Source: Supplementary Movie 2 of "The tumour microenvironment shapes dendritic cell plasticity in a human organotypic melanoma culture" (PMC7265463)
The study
The authors build a human skin melanoma culture from decellularized human dermis, fibroblasts, keratinocytes and melanoma cells, inject cDC2s (CD1c+ CD14- dendritic cells from healthy donor blood) into the dermis, and study how the tumour environment affects them.

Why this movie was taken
It is part of the live-imaging description of the culture. BLM melanoma cells express GFP (green); cDC2s were pre-labelled with the membrane dye PKH26 (magenta); second harmonic generation (grey) shows collagen fibres of the dermis. Two-photon time-lapse, 950 nm excitation given for the cell signals; imaging sessions began about 4 h after injection. Single panel. The description gives 18 frames, 2 min apart, 36 min in all; scale bar 20 µm. No clock is visible in the frames supplied. The file has 112 frames, about 57 distinct, so file frames do not map simply onto time points, and the first and last are nearly identical; playback may repeat.

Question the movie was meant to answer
How do dendritic cells and melanoma cells behave over time in this tissue, and what, if any, contact occurs between them?

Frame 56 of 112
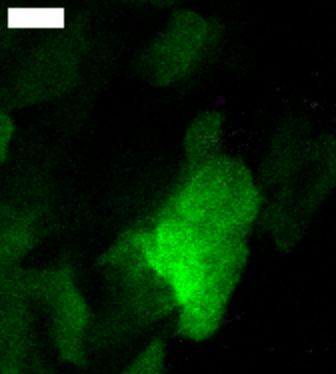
The system is a rebuilt human skin melanoma: BLM melanoma cells growing with fibroblasts and keratinocytes in decellularized dermis, into which cDC2s were injected hours earlier. In living tissue, cDC2s crawl through the collagen, probe cells with short-lived protrusions, take up antigen and present it mainly to CD4 T cells. Tumours can blunt that work through secreted factors and perhaps through direct touch, so the movie asks whether and how the two cell types meet.

At this moment the melanoma cells form a loose nest. GFP fills a lobed mass roughly 85 µm long, probably several cells pressed together or overlapping in depth, with a blunt process at one end. Dimmer neighbours probably lie partly out of the focal plane or express less GFP. Smooth outlines and evenly spread GFP give no sign of fragmenting cells.

Only a PKH26 speck of a few micrometres marks the cDC2, just beyond the blunt process. One frame earlier the same place held a PKH26-labelled cell body, and wavy collagen bundles filled the tissue beside the nest. GFP, PKH26 and second harmonic have faded together, so excitation or detection has dropped; neither the cDC2 nor the collagen is really absent. This single dim frame cannot show contact or movement.

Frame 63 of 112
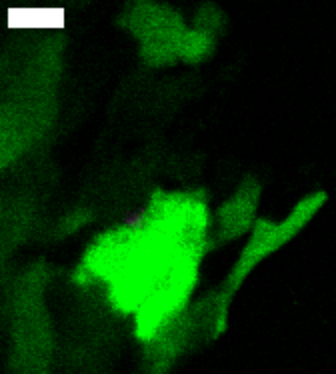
The melanoma cells largely hold their positions while a PKH26-labelled structure, probably part of a cDC2, appears at the edge of their nest. The abrupt change of layout at the start is the recording beginning again, now without the collagen signal, so it is no movement of the nest. From there the nest keeps a wedge shape. GFP nearly doubles in all the cells within two frames and then levels off, faster than protein synthesis would allow; in the showing with collagen, second harmonic rises at the same step, so excitation, detection or depth explains it.

Beside the nest, a slender melanoma cell about 60 µm long tapers at both ends from a wider middle, probably where its nucleus sits. This shape suits a mesenchymal cell stretched along matrix, though it does not visibly advance.

A PKH26 speck about 4 µm across first shows near one flank of the nest and is lost. A patch about 8 by 6 µm then abuts a notch in the nest's border. Either could be a dendrite or cell edge entering the plane, or shed membrane. The patch is the first candidate contact in this pass, but no approach was seen and its duration is unknown.

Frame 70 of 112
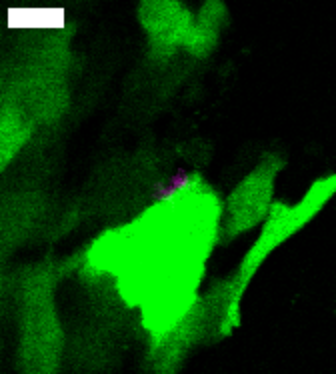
A cDC2 probably now lies against the melanoma nest, touching it on and off or leaving and re-entering the imaged plane. The PKH26 patch vanishes, returns in the nest's notch as an area about 14 by 10 µm, fades and vanishes again, then reappears as a strip about 14 µm long nearer the nest's tip. That is large enough for a section through a cell body, which makes shed debris or noise less likely. Between its two clear appearances its centre shifts about 16 µm along the same border, while the neighbouring collagen moves less than 1 µm, as if the cDC2 were gliding over the tumour surface. The gaps mean that two cells, or one cell cut at different depths, remain possible.

The melanoma cells shift by only about 2–4 µm. Their GFP climbs again across the field, pointing to changing depth or detection, so the straightened notch may be signal saturation rather than membrane advance. PKH26 beside GFP shows closeness within optical resolution, not adhesion or antigen uptake.

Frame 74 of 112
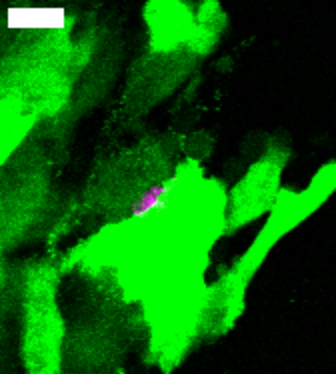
The cDC2 probably keeps working the same stretch of melanoma border rather than passing along it. PKH26 first curls over the nest's tip, is missing for two frames, then returns as a compact patch about 14 µm long, some 15 µm back along that edge. This reversal weakens my one-way gliding reading. Back-and-forth probing would fit, but so would different parts of one cell, or two cells, crossing the imaged plane.

Round GFP bodies about 11 µm across, with micrometre-sized GFP puncta between them, now stand out beyond the tip. They are smaller and rounder than the melanoma cells, so they are probably blebs or fragments shed by them, though rounded ends of deeper cells remain possible. A dim melanoma cell also emerges behind the PKH26 patch, so the cDC2 appears to lie in a cleft between it and the bright nest, possibly touching both. Where PKH26 and GFP share pixels, the membranes are close or stacked in depth; this does not show uptake.

The tip itself becomes a narrow point and advances about 5 µm, by extension or a changed section. GFP rises everywhere again, so the slender cell's apparent thickening is mostly detection or depth. The rounded recess opening on the nest's far side could be a deeper section or real edge retraction.

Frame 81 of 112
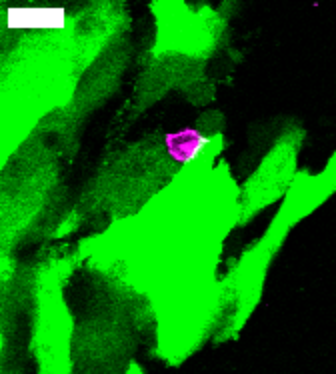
The cDC2 now shows itself as a whole cell and sits between the melanoma nest and one of the round GFP bodies. PKH26 outlines a cell about 15 by 12 µm with a darker core, as expected when a membrane dye marks the surface and the nucleus stays unstained. Starting as a flat patch, it narrows to a thin curved strip, shrinks to a rim over the nest's tip, broadens into a cup about 17 µm wide, then draws back beside the tip, compact with short corners. Its centre ends about 25 µm from where it began, mostly moved before the cup formed, while the collagen nearby shifts by about 1 µm or less.

This favours one cDC2 crawling and probing, probably through actin-driven protrusion and retraction, though its rise into the plane could explain part of the growth. The cup touches the 11 µm GFP body as well as the tip, and afterwards the cDC2 stays within about 2 µm of that body, which may be shed tumour material within its reach. PKH26 meets nest GFP in every frame here, so contact seems to persist rather than break. GFP inside the cDC2 is no higher than in the tissue around it, so uptake is unsupported.

The melanoma tip advances about 9 µm, more than the rest of its nest. A growing process or a changing section would both fit.

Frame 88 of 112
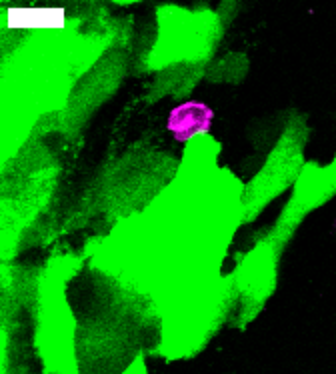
The cDC2 stretches from the melanoma nest toward the round GFP bodies, then draws back to the nest. At first its compact, rim-stained body wedges between the nest's tip and the nearest body, touching both. PKH26 then elongates to about 19 µm, keeping one end on the tip while the other reaches a GFP body about 11 µm wide, which it abuts for about two frames. The body it first touched is no longer beside the tip; a similar one lies about 13 µm farther out and, within a few frames, some 24 µm away. If it is the same body, the cDC2 may have pushed it, or it slid off by itself; bodies at different depths remain possible. GFP inside the cDC2 stays no higher than in the tissue around it, so this is touching of probable tumour fragments, without visible capture.

The cDC2 next broadens over the tip, becomes angular with one corner on the flank, and finally rounds up, about 17 by 14 µm. Such shape cycling around a retained foothold suggests actin-driven crawling and probing under weak adhesion. It also leaves the cleft, separating from the dimmer melanoma cell behind. Its brighter interior patch is probably internalized dye or folded membrane.

The nest's tip broadens from about 10 to 13 µm as the cDC2 shifts, and its side notch closes, through local remodelling, signal saturation or a deeper section.

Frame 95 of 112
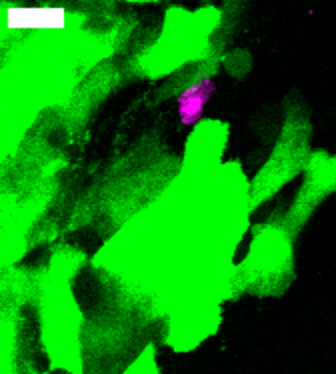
The cDC2 appears to loosen its hold on the melanoma nest after another round of probing. Its body swings twice between the flank and the end of the tip, about 7–9 µm each way, pressing broadly on the flank while a short corner reaches over the tip. It then rounds up at the end of the tip, with several unstained pockets that suggest an indented nucleus or large vesicles. Finally it narrows into a wedge about 17 by 9 µm. The bright PKH26–GFP overlap disappears, leaving a gap of 1–2 µm, while the dimmer far end reaches toward a faint process of the neighbouring melanoma cell. This fits release followed by re-polarization, though contact could continue above or below the plane. Contact therefore looks prolonged but reversible.

A faint PKH26 structure briefly appears beyond the slender melanoma cells, possibly part of another cDC2. One of those cells becomes rounder, and its tail seems shorter, through retraction or a changed section. The round GFP body that had lain near the cDC2 now rests against the neighbouring melanoma process and hardly moves, so independent motility is not supported here.

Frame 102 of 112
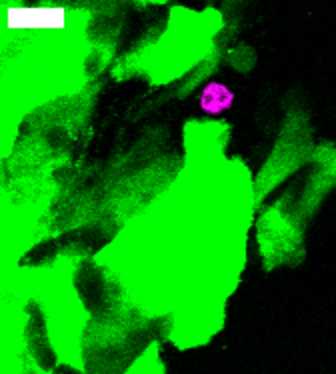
The cDC2 opens a lasting gap to the melanoma nest. My earlier release reading was premature, because its wedge-shaped body first touches the tip again and spreads briefly over its end. It then pulls into a round body about 12 µm wide, leaving a dark gap of about 1–3 µm that lasts through the rest of the interval. The cell sits about 8 µm from its starting point, and has not clearly joined the neighbouring process it reached toward. Its bright PKH26 rim and unstained pockets suggest an intact cell that has withdrawn its protrusions, probably as cortical actomyosin tension overcame weak adhesion. A thin dendrite above or below the plane could still bridge the gap.

The rounder melanoma cell also loses its broad lower connection to the nest, its end shortening by about 8 µm as a cleft opens between them. Trailing-edge retraction is possible, but GFP dims in adjoining cells while brightening on the nest's opposite side, so a tilted or shifted section may explain it.

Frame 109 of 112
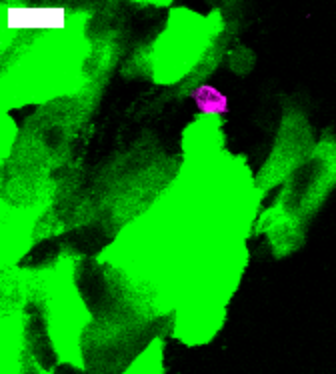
The cDC2 and the melanoma nest renew contact, and the melanoma side covers much of the distance. The round cDC2 first stretches into a pinched, two-lobed shape with one end reaching toward the nest. The nest's blunt tip, about 16 µm wide, then puts out a knob about 8 µm wide that advances nearly 6 µm, and the cDC2 settles over it, so that PKH26 and GFP overlap across about 8 µm. A dimmer cDC2 lobe spreads sideways from this foothold and withdraws, leaving a compact, angular cell still abutting the tip. The knob then flattens, keeping about 3 µm of its advance. GFP is steady or falling as the knob forms, so rising brightness cannot have made it.

This looks like repeated probing by actin-driven protrusion and contraction, with weak, reversible adhesion. A melanoma protrusion, or a pull through a membrane tether, would explain the knob; part of it could be a shifted section, since GFP dims in several neighbours. The same caution applies to the rounder melanoma cell, whose end shortens further. The overlap is patchy and fades within a few frames, and no GFP stays inside the cDC2, so transfer is not shown.

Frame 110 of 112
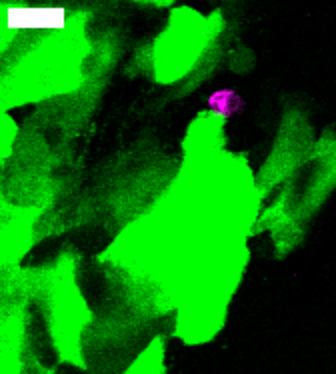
The cDC2 pivots across the end of the melanoma nest without letting go. Its centre moves about 5 µm sideways, toward the slender melanoma cells, while the nest itself barely shifts, so this is the cell's own movement rather than shared drift. The contact of the previous frame, about 7 µm wide, narrows only modestly, to about 5–6 µm at one corner of the tip, where PKH26 and GFP still overlap. The opposite side of the cDC2 also pulls clear of the neighbouring cell's faint process, so the cell has not transferred to that neighbour.

PKH26 stays bright over the foothold but is dim and ragged on the side facing the direction of travel. This is probably a thin leading lobe, or a part of the cell tilting out of the plane. Advance in front with a slightly smaller attachment behind fits weakly adhesive, actin-driven crawling.

The melanoma tip bulges by about 1 µm where the cDC2 left, perhaps relaxing, but this is close to the flicker of its edge. The rounder cell's end dims and narrows again, most simply a shifted section.

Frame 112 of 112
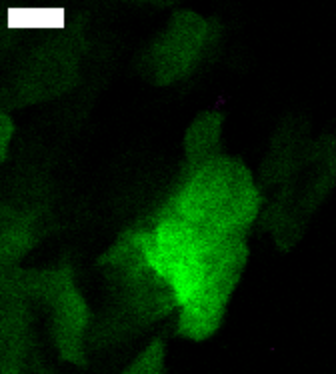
The cDC2 and melanoma cells hold their arrangement; this stretch gives no evidence that the contact ends. GFP and PKH26 dim together in every cell while positions and most outlines persist, and collagen faded equally at this point in the first showing. Lower excitation or detection fits best, since GFP leakage from dying melanoma cells would not also remove a membrane dye from the cDC2 or the signal of collagen. At first the cDC2 remains about 12 µm wide, with a bright membrane-rich spot near its foothold. Then only a few PKH26 specks remain beside the tip, too few to judge touch or release.

The dimming reveals that the nest is not uniform: GFP is strongest along one flank and weaker in the tip, probably because cells overlap, differ in expression or vary in thickness. The cDC2 was therefore touching a thinner or weaker-expressing process. That process, about 16 µm long, survives at a brightness similar to the first frame of this pass, where the nest was a plain wedge. Saturation therefore did not create it: it grew out or came into the plane during the recording. Overall, one cDC2 probably made prolonged, shifting contact with melanoma cells and touched shed-looking GFP bodies, with no visible killing or GFP uptake.

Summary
In this rebuilt skin melanoma, a probable single cDC2 moved along the border of a melanoma nest and touched both living tumour cells and round GFP bodies. The file shows one 56-frame sequence twice: first with collagen, then, from frame 57, without it. Frame 56 is the dim end of the first showing. The first showing places the cDC2 in a pocket between the nest and dense, wavy collagen bundles.

If one pass spans 36 min, each file frame is roughly 0.65 min, though the mapping is uncertain. PKH26 flickered on the nest's flank over frames 63–74 (about 4–11 min), then outlined a whole cell at the tip, also beside an 11 µm GFP body (frames 77–83, 13–17 min). The cDC2 stretched to reach such a body (frames 84–85), drew back, and probed flank and tip. A 1–3 µm gap lasted over frames 98–104 (27–31 min) until a melanoma knob and the cDC2 met again (frames 105–106). Its net path from frame 67 to 110 was about 50 µm, against about 3 µm or less for collagen. Melanoma cells shifted about 8–18 µm relative to collagen, unevenly, and a blunt process appeared at the nest's tip. Neither part died visibly.

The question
The movie answers this partly. One cDC2 stays close to melanoma cells, changes shape, and makes prolonged but reversible contact, first on the flank (frame 74), then on the tip (frames 88 and 109). The melanoma cells are not just a passive surface: a process about 16 µm long is present at frame 112 and absent at frame 57 at similar brightness. It grew out or entered the plane; the collagen pattern also changes gradually, so some change of depth or matrix is likely.

The authors describe this recording as cDC2s sampling tumour-derived particles. Contact with round GFP bodies is visible (frames 77–85), but GFP inside the cDC2 never clearly exceeds its surroundings, so uptake is not shown. Overlap in one plane shows proximity, not adhesion or signalling. The 56 frames per pass do not match 18 time points, so durations are provisional. One cell cannot show typical behaviour or what contact does to either partner.

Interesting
First, the cDC2 lingers at one melanoma process. Adhesion, local chemokine, or confinement between nest and collagen could retain it. I am moderately sure it lingers, but not why. In mouse skin, dermal dendritic cells crawl at about 3.7 µm/min and slow near danger signals (PMC2583051). Three-dimensional tracking with and without melanoma cells, plus integrin or chemokine-receptor blockade, would separate these. Contact need not be what reprograms the cell: BLM-conditioned medium alone raises CD14 on cDC2s about as much as co-culture (PMC10897516).

Second, this cDC2 stays compact, with a PKH26-bright interior patch (frame 88). In the study's companion recording (Supplementary Movie 3) a cDC2 stretches to about 30 µm and rounds up again, so compactness is not fixed by this tumour culture. The patch could be endocytosed dye or folded membrane. Confidence is low; LifeAct and endosome reporters in tumour-free and tumour cultures would help.

Third, the round GFP bodies and puncta (frames 72–85) look like shed melanoma blebs or fragments. One is gone from beside the tip, and a similar one lies farther away, as the cDC2 sweeps past (frames 83–89), perhaps pushed. Confidence is moderate that they are tumour-derived and low that they are taken up; depth stacks, a melanoma membrane label and sorting cDC2s to measure internal GFP would test this.

